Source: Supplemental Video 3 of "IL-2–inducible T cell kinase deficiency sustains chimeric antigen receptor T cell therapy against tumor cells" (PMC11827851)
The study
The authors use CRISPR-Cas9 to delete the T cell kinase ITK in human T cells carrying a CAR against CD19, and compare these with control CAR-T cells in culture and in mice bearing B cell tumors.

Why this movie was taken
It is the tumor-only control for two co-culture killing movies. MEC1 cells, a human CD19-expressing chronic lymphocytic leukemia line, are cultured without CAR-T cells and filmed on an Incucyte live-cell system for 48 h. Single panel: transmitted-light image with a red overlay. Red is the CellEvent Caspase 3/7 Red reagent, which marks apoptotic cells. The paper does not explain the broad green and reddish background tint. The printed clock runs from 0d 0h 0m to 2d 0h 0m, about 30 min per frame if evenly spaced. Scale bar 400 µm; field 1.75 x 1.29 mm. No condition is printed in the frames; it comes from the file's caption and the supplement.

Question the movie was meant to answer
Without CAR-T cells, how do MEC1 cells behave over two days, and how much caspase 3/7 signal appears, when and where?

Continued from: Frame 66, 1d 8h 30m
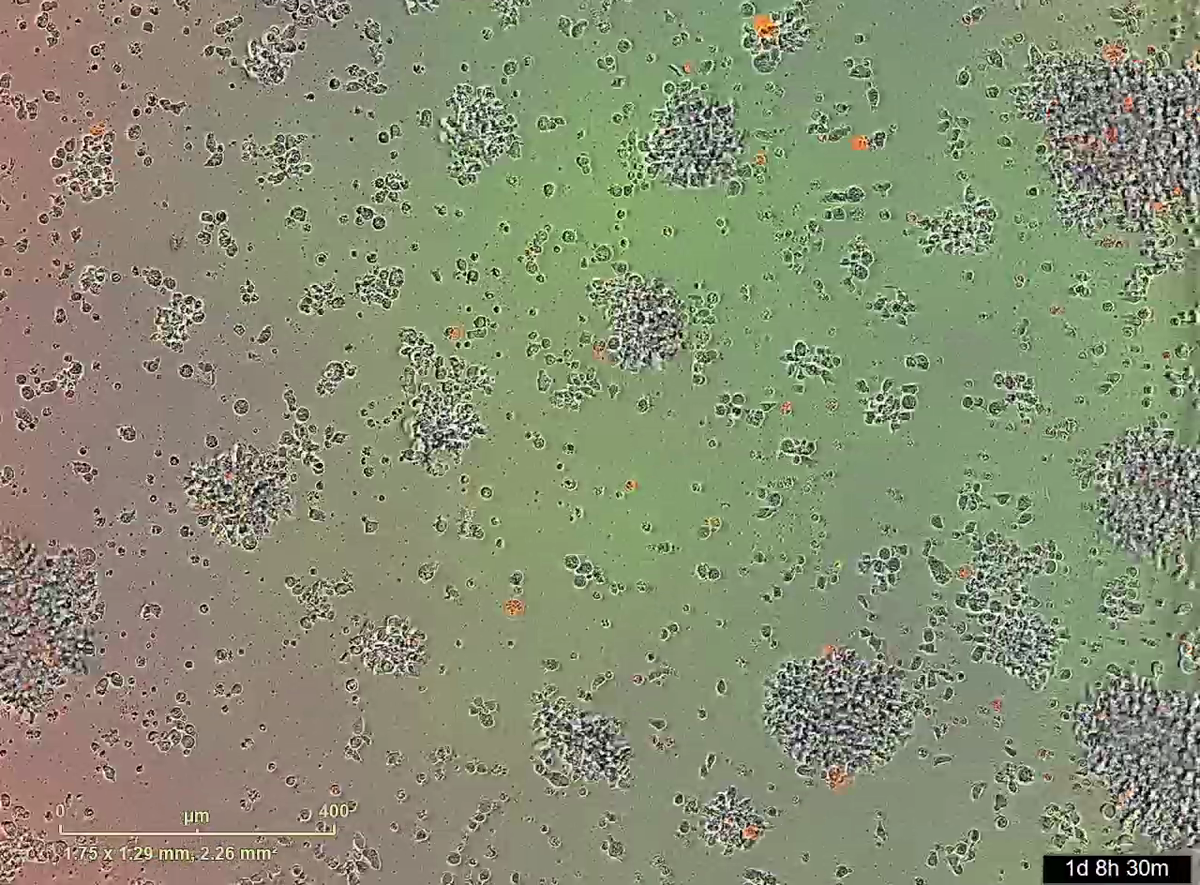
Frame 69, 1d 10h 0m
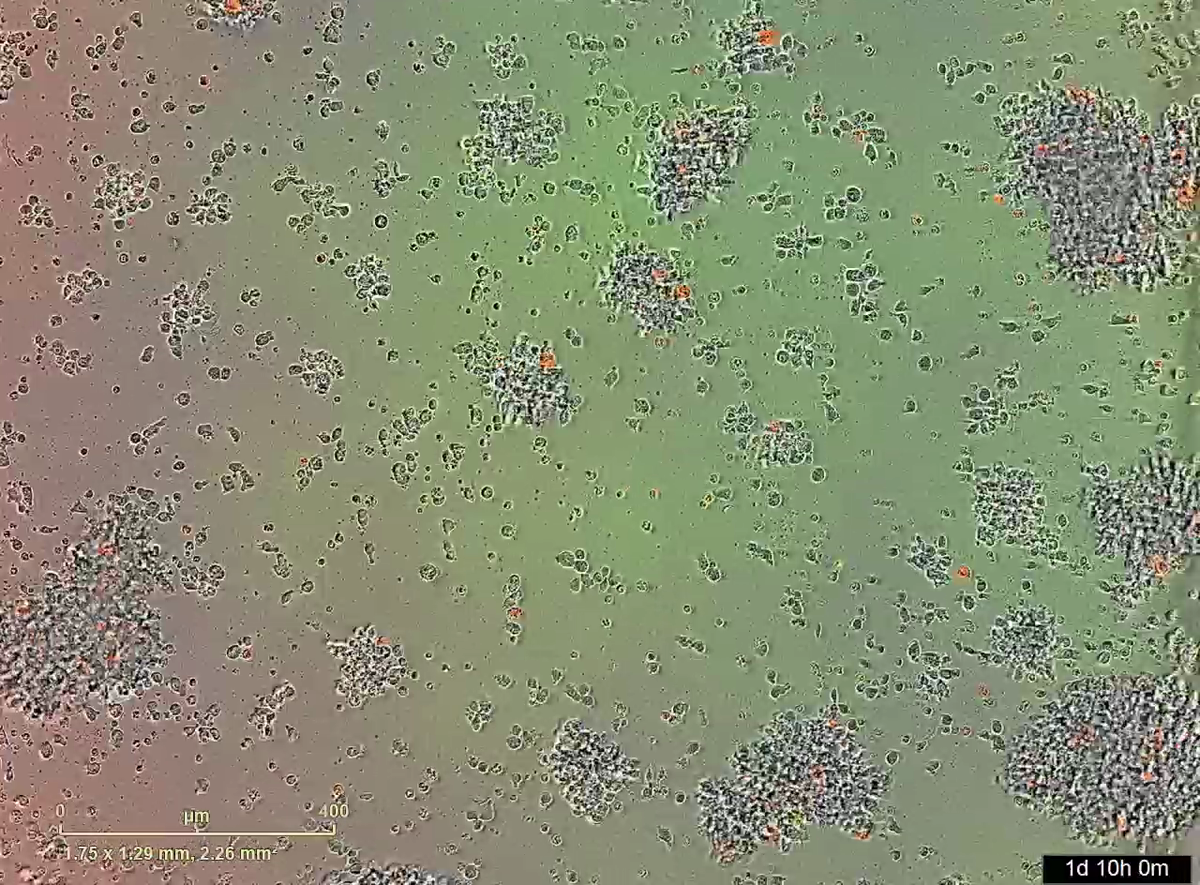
The MEC1 aggregates are still fusing, but weaker associations also come apart. At the left margin, a cluster moves toward the large mass, is bridged to it by 1d 9h 30m and merges broadly with it by 1d 10h. Below mid-field, the compact mass takes in a smaller neighbour that already carried caspase-3/7 signal, and the pair is still lobed at the end. Near the opposite edge, a loose two-lobed group instead separates into two clusters by 1d 9h 30m. Too few contacts probably joined its lobes to resist crawling or currents.

Caspase-3/7 foci now mark more of the large aggregates, although the number of bright foci in the whole field stays at roughly thirty to forty, so much of the change could be redistribution. Some of that signal is clearly collected: at mid-field, a positive clump beside a loose cluster travels with it and ends up on the compacted mass. Other foci could be new deaths inside, perhaps from crowding or limited nutrients, but rotation and focus could also reveal older ones. Most visible cells remain negative.

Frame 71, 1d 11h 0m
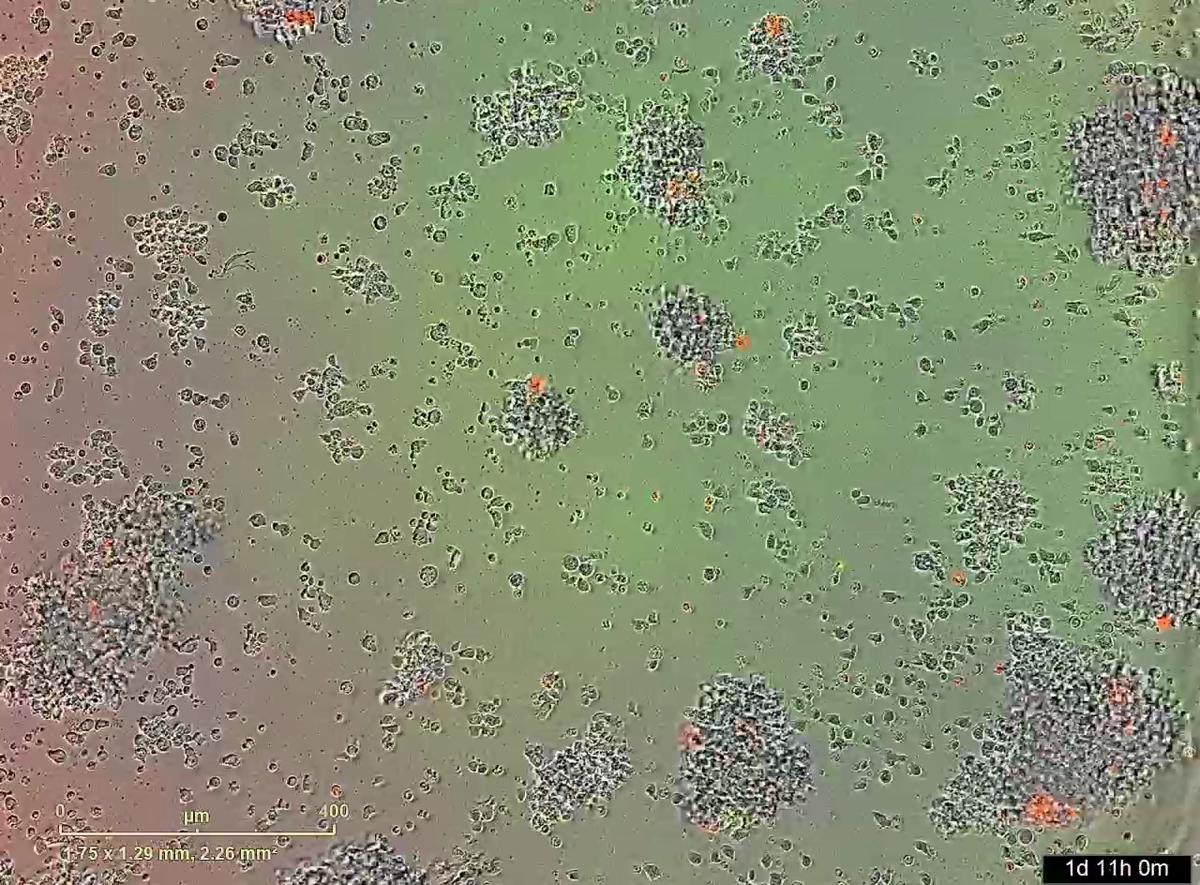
The MEC1 aggregates are both compacting and recruiting more clusters, but coming close does not guarantee fusion. Below mid-field, the lobed pair becomes one compact mass within the hour, faster than the earlier roundings, which suggests that its cells had already made broad contacts. At the lower corner, the neighbouring cluster moves in and is joined to the large aggregate as a lobe by 1d 11h. In the upper middle, two clusters nearly touch at 1d 10h 30m, then separate again; adhesion probably never became extensive enough to hold them against crawling or currents. The left-margin mass stays elongated.

Caspase-3/7-positive material shifts around the lower of these two clusters and ends on its outer margin, consistent with rotation or rearrangement. A brighter positive patch also appears along the corner aggregate's lower edge. Scattered foci were already present there, so it could reflect local apoptosis, gathering of dead cells or material turned into view. Most cells remain negative, without a population-wide rise in death.

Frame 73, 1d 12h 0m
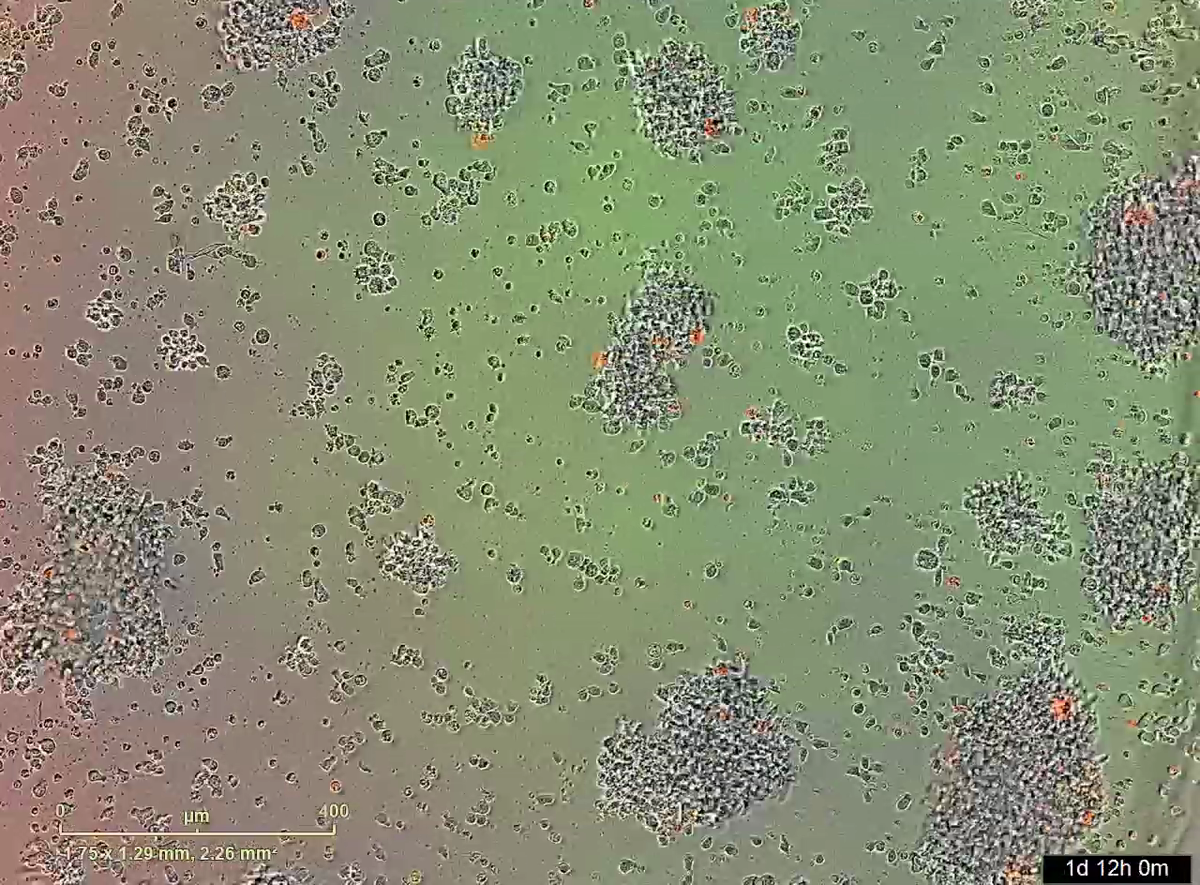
The MEC1 clusters complete two separate mergers within the hour, each starting from narrow contact. At mid-field, two compact clusters that were apart at 1d 11h touch through a thin neck by 1d 11h 30m and form one elongated mass by 1d 12h. The upper of these two is the cluster that had just failed to bond with a neighbour above it, so a failed meeting does not mean that its cells cannot adhere. Below, a looser cluster is bridged to the large mass and then joins it along a broad front. A small first contact probably recruits more adhesive contacts as cells crawl across it. Nearer the upper border, two clusters that lay close together at 1d 11h move apart without joining and become rounder, so each still holds together well. The left-margin mass is now less elongated.

Both mid-field partners already carried caspase-3/7-positive clumps, and positive foci remain on the outer margins of their fused mass, so fusion pools dead cells without an obvious burst of killing. The corner aggregate's bright patch is replaced by smaller foci along its edge, which favours rearrangement or changing focus over spreading apoptosis. Most cells stay negative.

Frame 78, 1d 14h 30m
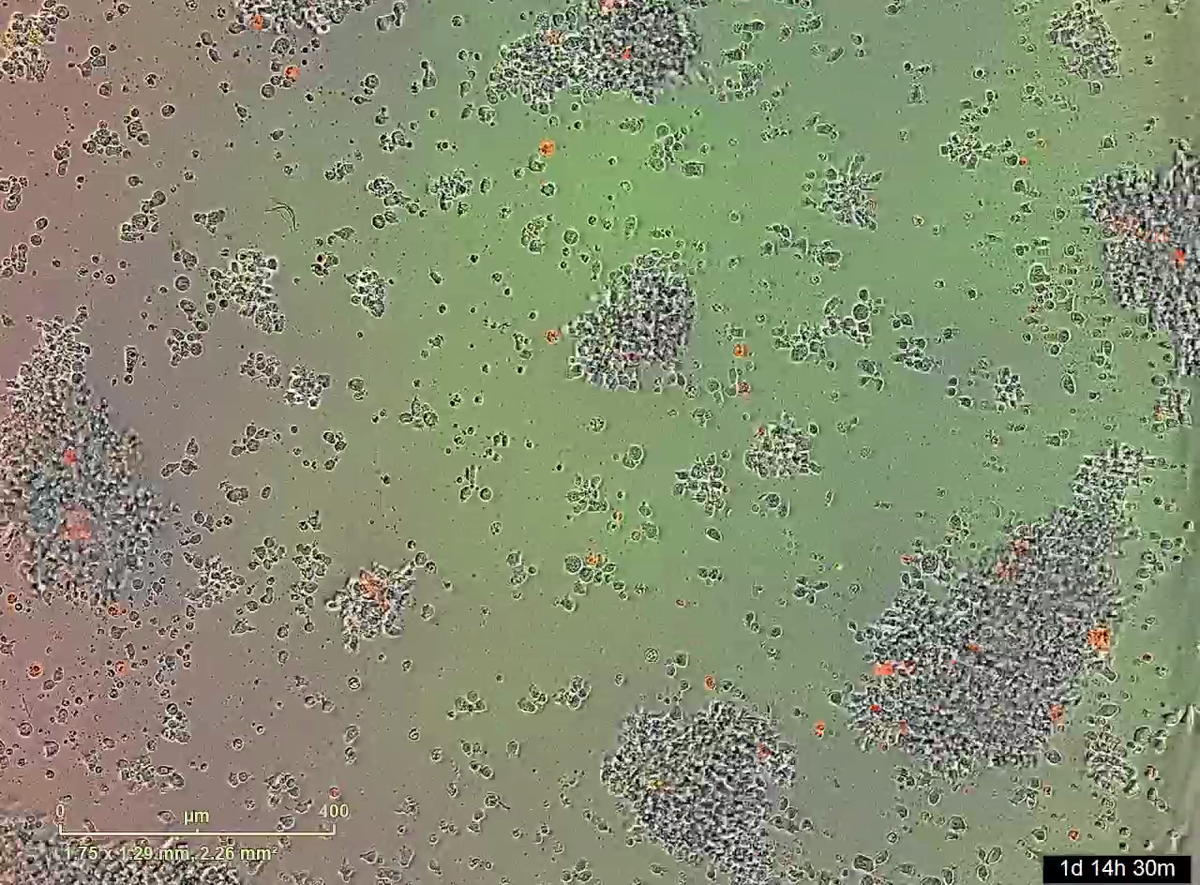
The MEC1 aggregates make their largest merger yet, while compaction elsewhere leaves dead cells outside. Near the well edge, a large cluster closes in on the corner aggregate and is joined by 1d 13h through a neck where a small loose group lay. The join broadens by 1d 14h, and a third cluster attaches as a tail. Along the upper border, the larger cluster first takes in a small neighbour that carried caspase-3/7 signal, at about 1d 13h. It is then linked to the second upper cluster at about 1d 14h and broadly fused with it by 1d 14h 30m. These two had drifted apart earlier, so whether clusters fuse probably depends on how long and how broadly they touch, more than on a fixed difference between them.

At mid-field, caspase-3/7-positive clumps on the fused mass's margins come to lie outside it as it moves and rounds up. One of them stays almost in place while the mass pulls away. Another positive clump is left behind when its upper cluster moves off. So fusion does not simply pool dead cells: dying cells probably lose adhesion and are squeezed or pulled free. Exclusion is incomplete, because the corner mass keeps a bright clump at its margin and scattered foci. Most visible cells remain negative.

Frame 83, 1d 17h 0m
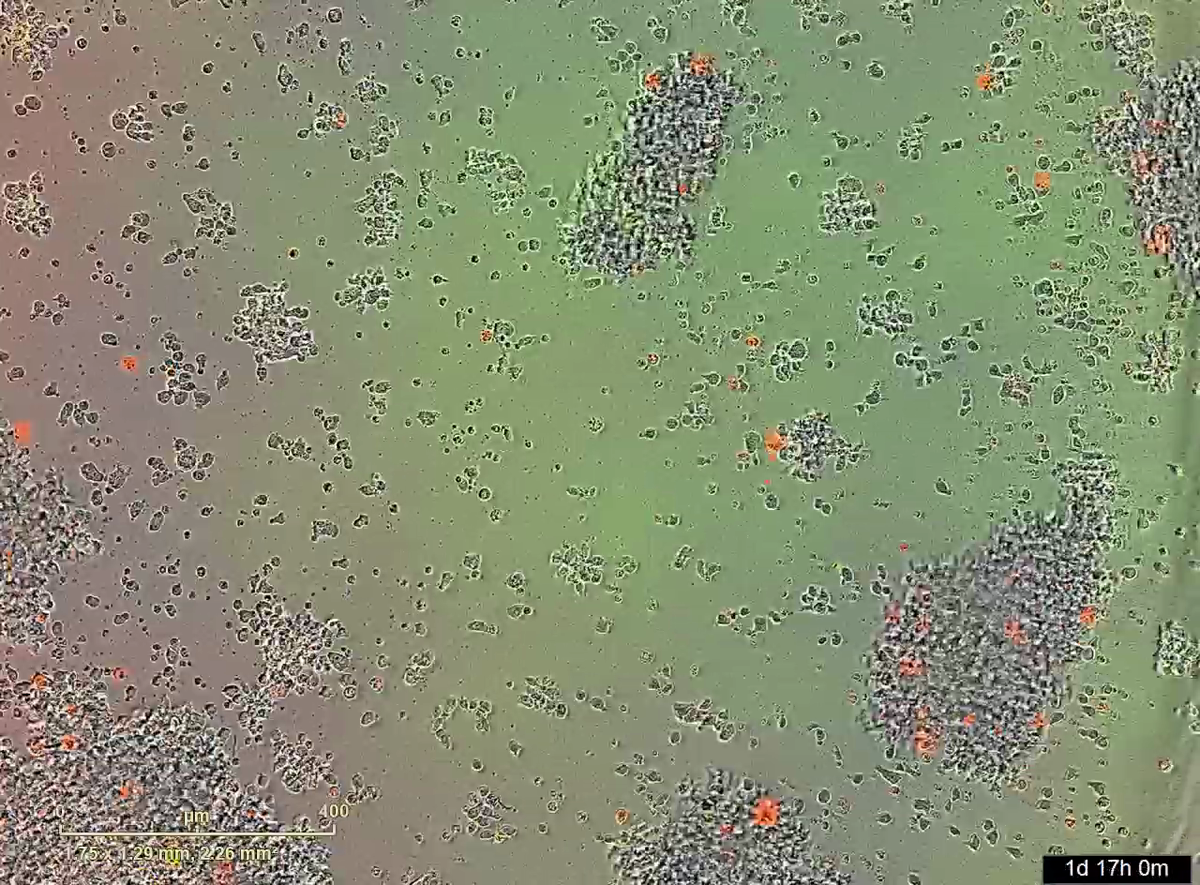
The MEC1 aggregates make another large merger, again from a narrow first contact. The clump that fused along the upper border moves inward while the mid-field mass moves toward it. They are apart at 1d 16h, joined by a thin neck at 1d 16h 30m, and form one elongated mass by 1d 17h. Each contains one of the two clusters that nearly touched and parted at 1d 10h 30m, so a failed first meeting did not prevent bonding six hours later. Adhesive contacts probably spread quickly once a few cells bridge the gap. The corner aggregate smooths its outline and shortens its tail by 1d 16h 30m, then the tail narrows again, so compaction still competes with crawling or currents. A very large aggregate also enters from below near the scale bar; that is movement into view, not growth.

Caspase-3/7 signal steps up: bright foci rise from about 35 to about 45 in the field, and their total area by about two thirds, though the aggregate entering view brings some of them. Positive clumps sit on the outer end of the newly fused mass and on several other margins. One clump first stands out beside a small cluster at 1d 16h 30m and touches it by 1d 17h, so dead material can be collected as well as left behind. The corner mass shows more scattered foci, from local apoptosis or rearrangement, but most visible cells remain negative.

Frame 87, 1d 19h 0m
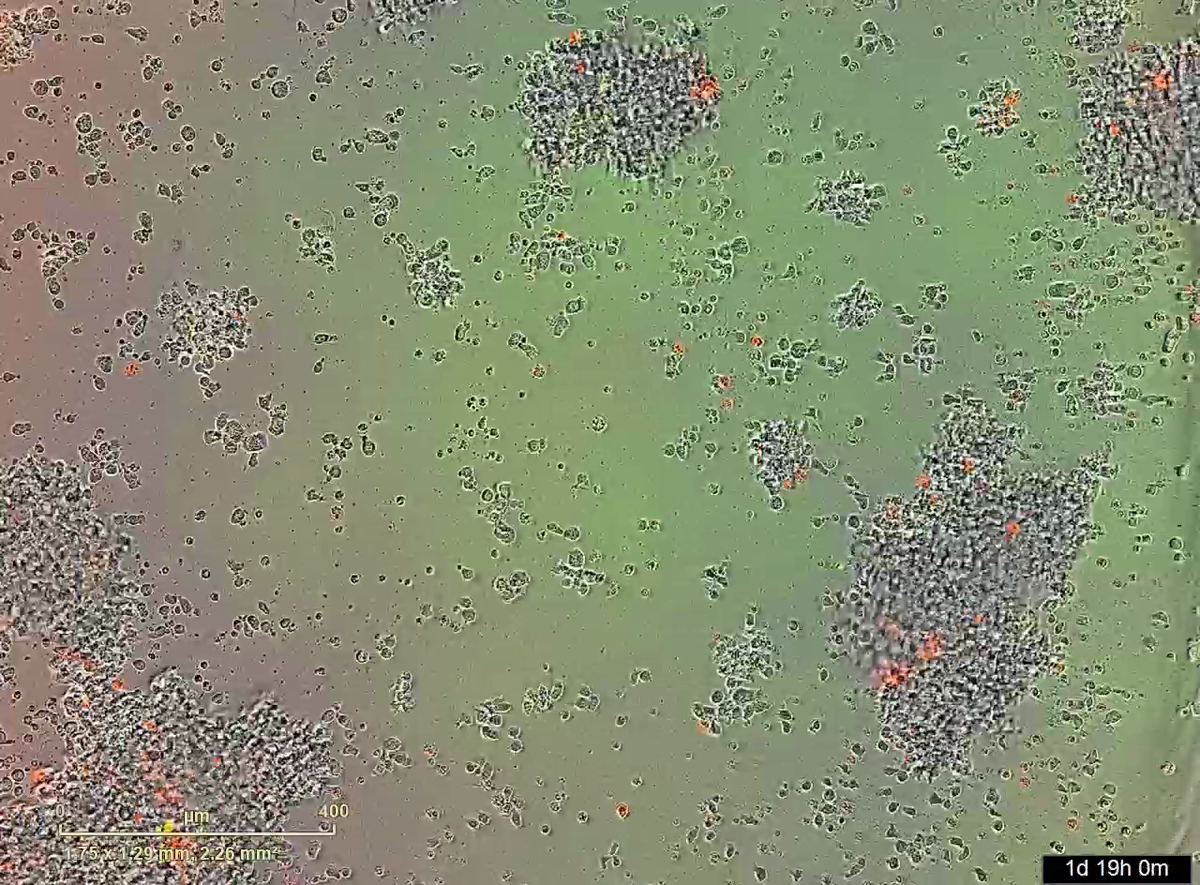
The MEC1 aggregates keep compacting and fusing. The mass that joined below the upper border is shorter but lobed by 1d 17h 30m and compact by about 1d 18h 30m, probably because cells inside kept exchanging contacts. In the lower left, a loose cluster moves into the large aggregate, attaches as a lobe by 1d 18h and is broadly joined by 1d 19h, when the left-margin mass also appears bridged to it. The corner aggregate's tail breaks from a small group at its tip by 1d 17h 30m, is linked to a group there again at 1d 18h and is largely drawn in by 1d 18h 30m, so that thin link was weak but could be remade. A new upper lobe appears by 1d 19h, either a recruited group or a deformation.

Beside the mid-field cluster, a caspase-3/7-positive clump travels along the margin from one side to the underside and breaks into smaller foci. Nearby positive single cells barely move, so the cluster is probably rotating or rearranging rather than the whole field drifting. The corner aggregate's scattered foci give way to a few bright clumps, perhaps as dead cells are gathered or turned into view, though local apoptosis remains possible. Most visible cells remain negative.

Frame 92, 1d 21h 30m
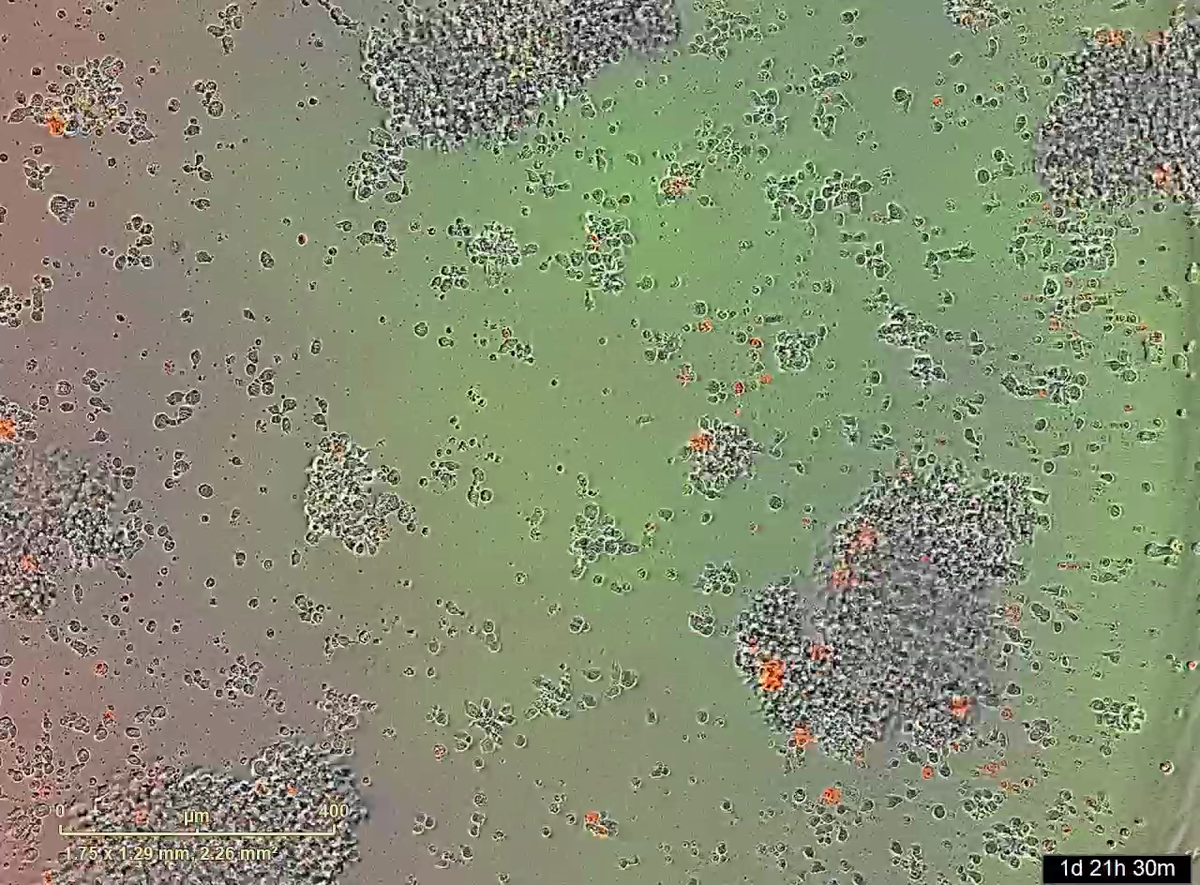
The MEC1 aggregates keep remodelling and exchanging partners, and their large-scale links are not all lasting. The corner aggregate absorbs its upper lobe by 1d 19h 30m, then bulges on its inward flank from about 1d 20h, and a distinct rounded lobe stands out by 1d 21h 30m. No large incoming cluster accounts for this lobe, so cells within the mass probably shifted by crawling or under currents. At the upper border, the compact mass moves outward and joins another cluster by 1d 20h 30m as a long mass. The left-margin bridge I reported did not hold: a gap is visible by 1d 19h 30m, and both masses later move partly out of view.

Caspase-3/7-positive clumps shift down the corner aggregate's inward flank, and a bright one sits in the new lobe by the end, consistent with rotation or rearrangement. Several foci lie just outside its lower margin, perhaps shed. Fewer foci in the masses leaving view do not indicate less death, and most visible cells remain negative.

